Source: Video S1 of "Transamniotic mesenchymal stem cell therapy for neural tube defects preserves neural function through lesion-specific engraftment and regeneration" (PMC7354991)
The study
The authors use rat embryos and fetuses with neural tube defects (NTDs), induced by all-trans retinoic acid (atRA), to test injection of bone marrow-derived mesenchymal stem cells (BMSCs) into the amniotic cavity as a treatment.

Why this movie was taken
It is the time-lapse part of the ex vivo work, made to follow the behaviour of individual BMSCs near a living embryo. BMSCs from 4-week-old Wistar rats, labelled with GFP by an adenoviral vector (green), were seeded in a glass-bottom dish and left to attach overnight. An E10.5 rat embryo with atRA-induced NTDs, its yolk sac removed, was then added. The single panel shows the embryo in grey, at upper left, and the green BMSCs; green marks the BMSCs and is not an activity sensor. Which part of the embryo is in view is not stated. Imaging was on a DeltaVision Elite microscope at 37 °C and 5% CO2, every 7 min for 24 h according to the methods; the paper's cell tracking covers 0 to 16 h. The exact period in this file is unsure, and no readable clock or scale value is seen.

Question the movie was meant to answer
Do the BMSCs move during co-culture, and if so, how and in which direction relative to the embryo?

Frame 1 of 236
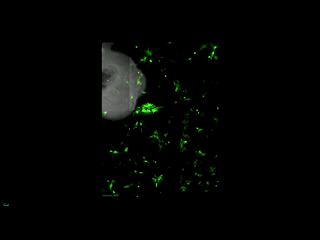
BMSCs are adherent stromal cells that crawl by extending actin-rich protrusions, gripping the substrate through integrins and pulling up the rear. In other work they follow chemokine gradients such as CXCL12 sensed through CXCR4, and injured tissue often releases such cues. The embryo here, at E10.5, should be closing its neural folds, but atRA excess disrupts the patterning and cell behaviours that closure needs, so it may leave neuroepithelium exposed. With the yolk sac removed, anything the embryo secretes can reach the dish directly. The experiment asks whether that living, defective tissue makes BMSCs move, and whether they move toward it.

At the start, the GFP-labelled BMSCs are already attached and spread across the dish, many elongated or branched with thin processes, as expected after overnight adhesion. They lie singly and in small groups at all distances, with one dense cluster next to the embryo's margin, extending a process away from it. This cluster cannot yet count as recruitment, since the cells were seeded before the embryo arrived. Some GFP signal also overlaps the embryo; those cells could be beneath it or on its surface, and a projected view cannot show that they have entered the tissue. Direction of movement remains to be seen.

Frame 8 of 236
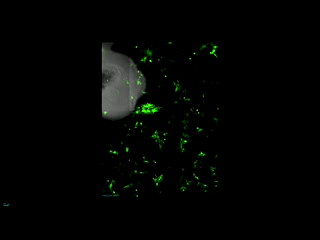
The BMSCs are remodelling their protrusions, but the population has not begun a clear advance on the embryo. Most cells keep their positions while individual cells change shape. In the branched group below the large cluster, a process reaching sideways is drawn in and the cells become more compact. Far from the embryo, a faint, broken cell outline becomes a long, narrow one, though a change in focal height could contribute. These changes probably reflect cycles of actin-driven extension and myosin-driven retraction, with most adhesions still holding: cells probing their surroundings rather than translocating.

The dense cluster stays at the embryo's margin, and its outward process shortens only slightly. That could be early rear retraction, but the cluster has not moved inward. Remodelling occurs both near and far from the embryo and in no common direction, so this interval gives no evidence of chemotaxis. Any embryonic gradient may need longer to form or to polarise the cells.

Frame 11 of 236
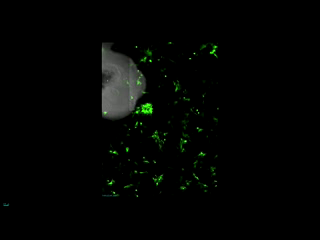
The BMSCs remain anchored over what is a single imaging step, since each image is held for about three frames. Most keep both position and shape, so adhesion to the substrate still dominates, with no shared polarity toward the embryo. Slow crawling, typical of mesenchymal stromal cells, would go unresolved in one step.

The exception is the dense cluster beside the embryo, which abruptly loses its outer part and process. Its embryo-facing side shifts only slightly inward. The remaining signal ends on a straight edge, along a line where BMSC groups above and below the cluster are also cut straight, which points to a seam between joined images. How much of this loss is real retraction therefore cannot be judged, and it does not confirm the suggestion of early rear retraction.

Far from the embryo, an elongated BMSC in a small group loses its long lower extension in the same step and now looks compact. It may have pulled in its tail through actomyosin contraction and adhesion release, but the same image problem could contribute. Neither change supports chemotaxis.

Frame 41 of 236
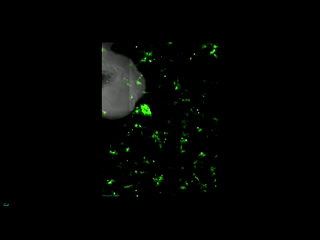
The BMSCs are still remodelling in place rather than migrating toward the embryo. Just below the dense cluster, an elongated BMSC shortens into a compact, rounded body early in the interval and then stays that way. Its neighbour shifts slightly toward it and away from the embryo, so these nearby cells show no attraction. Rounding like this probably reflects actomyosin contraction with loss of some adhesions; preparation for division is possible, but no daughter cells appear.

The dense cluster's square outer edge gives way at the next image to a slanted one with a short tail, then barely changes. The outer part lost before does not return, so that loss was not a passing glitch; but the tail ends on the same straight image line, so the cluster's true outer end may be hidden there. The cluster stays beside the embryo without closing the gap.

At the embryo's upper margin, a thin GFP-positive process becomes visible between the margin and a nearby BMSC group, and it persists. This may be a cell probing toward the tissue, but which cell extends it is unclear. Distant BMSCs largely hold position, so any chemotactic response remains undetected.

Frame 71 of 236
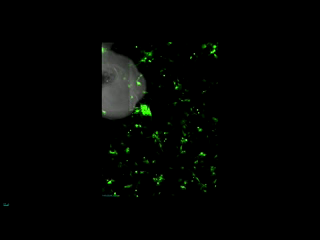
The BMSCs closest to the embryo are becoming more active, while the wider population still holds its ground. In the small group between the dense cluster and the embryo, compact cells spread gradually and end with streaky signal reaching toward the margin on one side and toward the cluster on the other. This is probably protrusion by cells already close to the tissue, since their bodies barely advance. Contact with the embryo, its secreted cues or neighbouring BMSCs could each prompt it.

The cluster's dark gaps fill in, mostly late in the interval, without its outline moving inward. Cells may be spreading into the gaps or accumulating GFP, though focus could contribute, so this is not evidence of recruitment.

Below the embryo, a small GFP-positive body drifts slowly sideways, without nearing the tissue. The embryo itself changes contour slightly, and a curved line sharpens near its margin, suggesting modest tissue movement or a shift in focus. Distant BMSCs still show no shared direction.

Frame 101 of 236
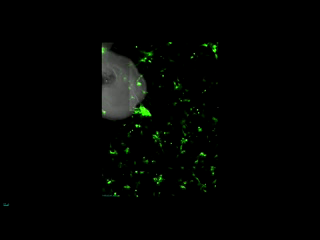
The BMSCs beside the embryo are now reshaping on the side facing it, though they barely advance. The dense cluster draws in its upper outer corner abruptly, within the first two or so imaging steps, and goes from a block to a wedge. Sudden collapse of one corner suggests that adhesions there let go and actomyosin tension pulled the edge in, rather than that cells crawled. The outer tip appears to stay put, but it lies on a straight image line that may clip it, so anchorage of the rear cannot be read from it. Meanwhile the cluster's inner side closes most of the gap to the small group, which now sends several parallel strands to the embryo's margin. This hints at embryo-directed polarity. Cell-cell pulling could also explain it, and the embryo's margin facing the cluster moves outward by about 2% of the field width, so the tissue itself narrows the gap.

Over the embryo, one rounded GFP-positive cell becomes angular, suggesting it is spreading. A smaller body deeper over the tissue slides along the embryo by about its own width while that angular cell barely moves, so it is probably crawling, or riding on a different tissue layer. Far away, the upper group rearranges into elongated shapes without approaching, and most other BMSCs hold position. Any response is therefore local, not population-wide recruitment.

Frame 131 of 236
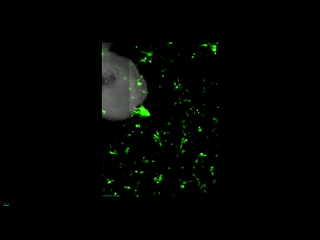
The cluster beside the embryo and the embryo itself are now drawing together. The cluster's outer tip draws in slowly by a small amount and becomes blunter, coming clear of the straight image line it had ended on, so this withdrawal is more trustworthy than its earlier apparent fixity. Meanwhile its inner side merges with the strands of the small group, leaving almost continuous BMSC signal up to the embryo's margin. Outer adhesions are probably letting go under actomyosin tension while contacts nearer the tissue hold. This fits slow, embryo-directed movement, although cell-cell pulling could produce the same compaction.

The embryo is not a fixed target: its margin facing the cluster bulges outward by roughly 2% of the field width, about as far as the tip moves inward, and its dark internal structure shifts, probably through growth, settling or slow rotation. Much of the approach may therefore be tissue moving toward the cells.

Over the embryo, the angular BMSC becomes more triangular as the beaded strand beside it shortens. Elsewhere, BMSCs reshape locally, with the far upper group drawing together, but no shared direction emerges. The response remains confined to the embryo's edge.

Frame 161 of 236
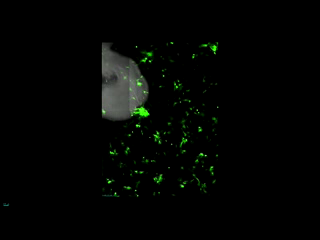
The cluster beside the embryo keeps its hold on the embryo side while its outer side slowly compacts. Its outer tip turns ragged and blunt but hardly moves, and the strands facing the embryo merge into fewer, thicker ones that reach as far as before and gain GFP signal. BMSC material is therefore gathering toward the embryo, with the cluster's centre shifting inward by only about half a per cent of the field width. Holding the front while the rear thins fits slow, embryo-directed movement, but shared actomyosin contraction across cell-cell contacts, pulling against the firmer contacts near the tissue, would look the same. The strands stop close to another straight image seam, so their true reach is uncertain.

The embryo bulges a little further outward, by more than the cluster moves inward, and its upper margin becomes more concave. Some small GFP-positive bodies over it shift slightly in the same direction as the bulge, suggesting they are attached to the tissue and carried along, although active crawling is not excluded. The larger triangular BMSC stays put.

Distant BMSCs only reshape locally, so population-wide attraction is still not visible.

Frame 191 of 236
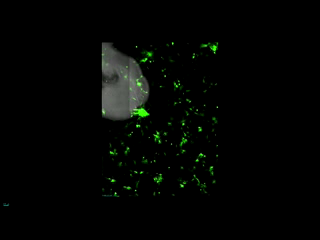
The BMSCs over the embryo are now the most active, extending long processes rather than moving their bodies far. Near the embryo's outer margin, a short GFP-positive body lengthens into a bent strand reaching inward over the tissue until it touches, or nearly touches, the larger triangular BMSC; the strand's signal then becomes beaded. The triangular BMSC itself keeps its place and the short arm it already had. Actin-driven protrusion, with adhesion to the embryo or to the neighbouring cell, probably explains the strand, and its course from one cell to the other suggests cell-cell probing, although a tilt of the tissue could bring a hidden process into focus. It does not show entry into the embryo.

The dense cluster's outer tip becomes pointed again without moving inward, and its embryo-side strands persist and brighten slightly, so the slow gathering toward the embryo continues.

The embryo's dark internal structure shifts slightly, but the overlying cells do not move as one with it: the triangular cell stays fixed while a smaller body beyond it drifts by about 1% of the field width. Distant BMSCs still show no common approach.

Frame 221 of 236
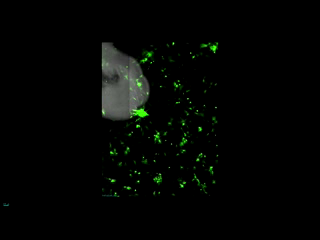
Two distant BMSCs round up abruptly, and one appears to divide. Far from the embryo, on its outer side, an elongated BMSC shortens into one compact, brighter body within about a single imaging step midway through the interval; two or three images later two similar bright bodies lie apart where it was. Rounding followed by two persistent bodies is what mitosis would produce, though without a nuclear label fragmentation cannot be excluded. Well below the embryo, a faint elongated BMSC rounds up just as quickly and stays compact, which could also be entry into mitosis or loss of adhesion.

Over the embryo, the bent strand breaks early in the interval. Its outer part condenses into a compact GFP-positive body at the margin, while a short remnant stays beside the triangular BMSC, whose arm persists. The outer cell probably lost its grip at the tip and actomyosin pulled the process back, so this inward extension was transient contact or probing, not the start of invasion.

The dense cluster's outer tip draws in slightly and its body broadens toward the embryo, partly absorbing the strands there, while a process below it becomes clearer. The inward shift is small but continues. Other distant cells reshape without approaching, so population-wide homing is still not visible.

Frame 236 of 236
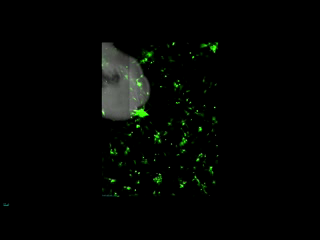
The system barely changes over these last few imaging steps. Over the embryo, the triangular BMSC keeps its arm and the compact body stays at the margin, so the broken strand is not replaced and no new extension toward the tissue begins. Adhesion rather than movement dominates here. The embryo bulges only very slightly further outward.

The dense cluster keeps its pointed outer tip and embryo-side strands. Beside those strands, a small BMSC at the margin becomes a little more compact, while the process below the cluster stays in place with small changes of shape.

Far from the embryo, the two bodies that came from one rounded BMSC remain separate, each shifting by no more than about its own width, which supports division over a brief change of shape. The other rounded cell stays compact and has not split. Elsewhere most cells hold position. By the end, this movie shows persistent remodelling and a small, local shift of the cluster toward the embryo, but no population-wide homing: BMSCs followed individually outside the embryo show no net drift toward it. Entry into tissue cannot be demonstrated.

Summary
BMSCs crawl by coupling actin protrusion and integrin adhesion to actomyosin contraction and rear release. Secreted cues from exposed embryonic tissue could bias that cycle; in cultured rat NTD embryos, blocking CXCR4 reduced engraftment of injected BMSCs (PMC9890536). Times are given as frames because the file's interval is uncertain: each image is held for three frames, so there are about 79 images.

From frames 1 to 41, attached BMSCs mostly reshaped in place. The dense cluster beside the embryo lost its outer part abruptly at frame 11, on a straight image seam, so real retraction there cannot be judged. By frame 71 its gaps were filling; at about frames 74 to 77 its outer corner collapsed, leaving a wedge, with strands from the neighbouring small group reaching the embryo's margin. From 101 onward its tip drew in slowly while its embryo side held and thickened. Between frames 41 and 221 its centre moved about 3% of the field width toward the embryo. Over nearly the same period the embryo's margin facing it bulged outward by about twice as much.

Over the embryo, one BMSC extended a strand toward its neighbour and lost it (161 to 203). Far away, one BMSC probably divided (207 to 216).

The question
The movie answers partly. BMSCs do move: most by extending and retracting processes around nearly stationary bodies, and the cluster by slow compaction with a small net shift toward the embryo. Frames 41, 101, 191 and 236 show this shift best. Its direction fits attraction, but cell-cell contraction could also produce it, and the embryo's own bulging does most to close the distance. Image seams touch both ends of the cluster, so its true reach is uncertain. Away from the embryo, 68 GFP-positive bodies followed through most of the movie showed a median displacement of about 1.3% of the field width and no mean approach (0.04 ± 0.17% of the field width, standard error); a shared drift of about 1% would have been detected. Population-wide homing is therefore not seen in this file, although a few single cells travelled further. A no-embryo control is needed to interpret the local shift. Entry into tissue cannot be judged.

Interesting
1. An elongated distant BMSC rounds up within about one image and becomes two lasting bodies (frames 204 to 236), while another rounds up at about frame 210. Division is likely for the first and possible for the second. GFP signal outside the embryo and cluster also rises by about half (frames 21 to 219), which could reflect continuing vector expression, spreading, focus or more cells. A nuclear label would separate these. The cluster's total signal stays almost flat, so its denser look is mainly compaction, though its brightness is near the display limit.

2. GFP-positive bodies over the embryo do not move as one. The larger triangular cell keeps its place and its arm, while a small body slides along the embryo by nearly twice its own width (frames 41 to 114). This suggests some crawl, or lie on tissue layers moving differently; I am moderately confident. Confocal z-stacks with an embryo membrane dye would establish depth, and integrin blockade would test adhesion.

3. The embryo's margin rounds outward as its dark internal structure shifts and a curved line appears, beginning before frame 101 beside the cluster. Growth, swelling, settling or rotation could explain this; the contour change is clear, its cause is not. Embryos imaged without BMSCs, with surface landmarks tracked in three dimensions, would separate these and correct the cell tracks.

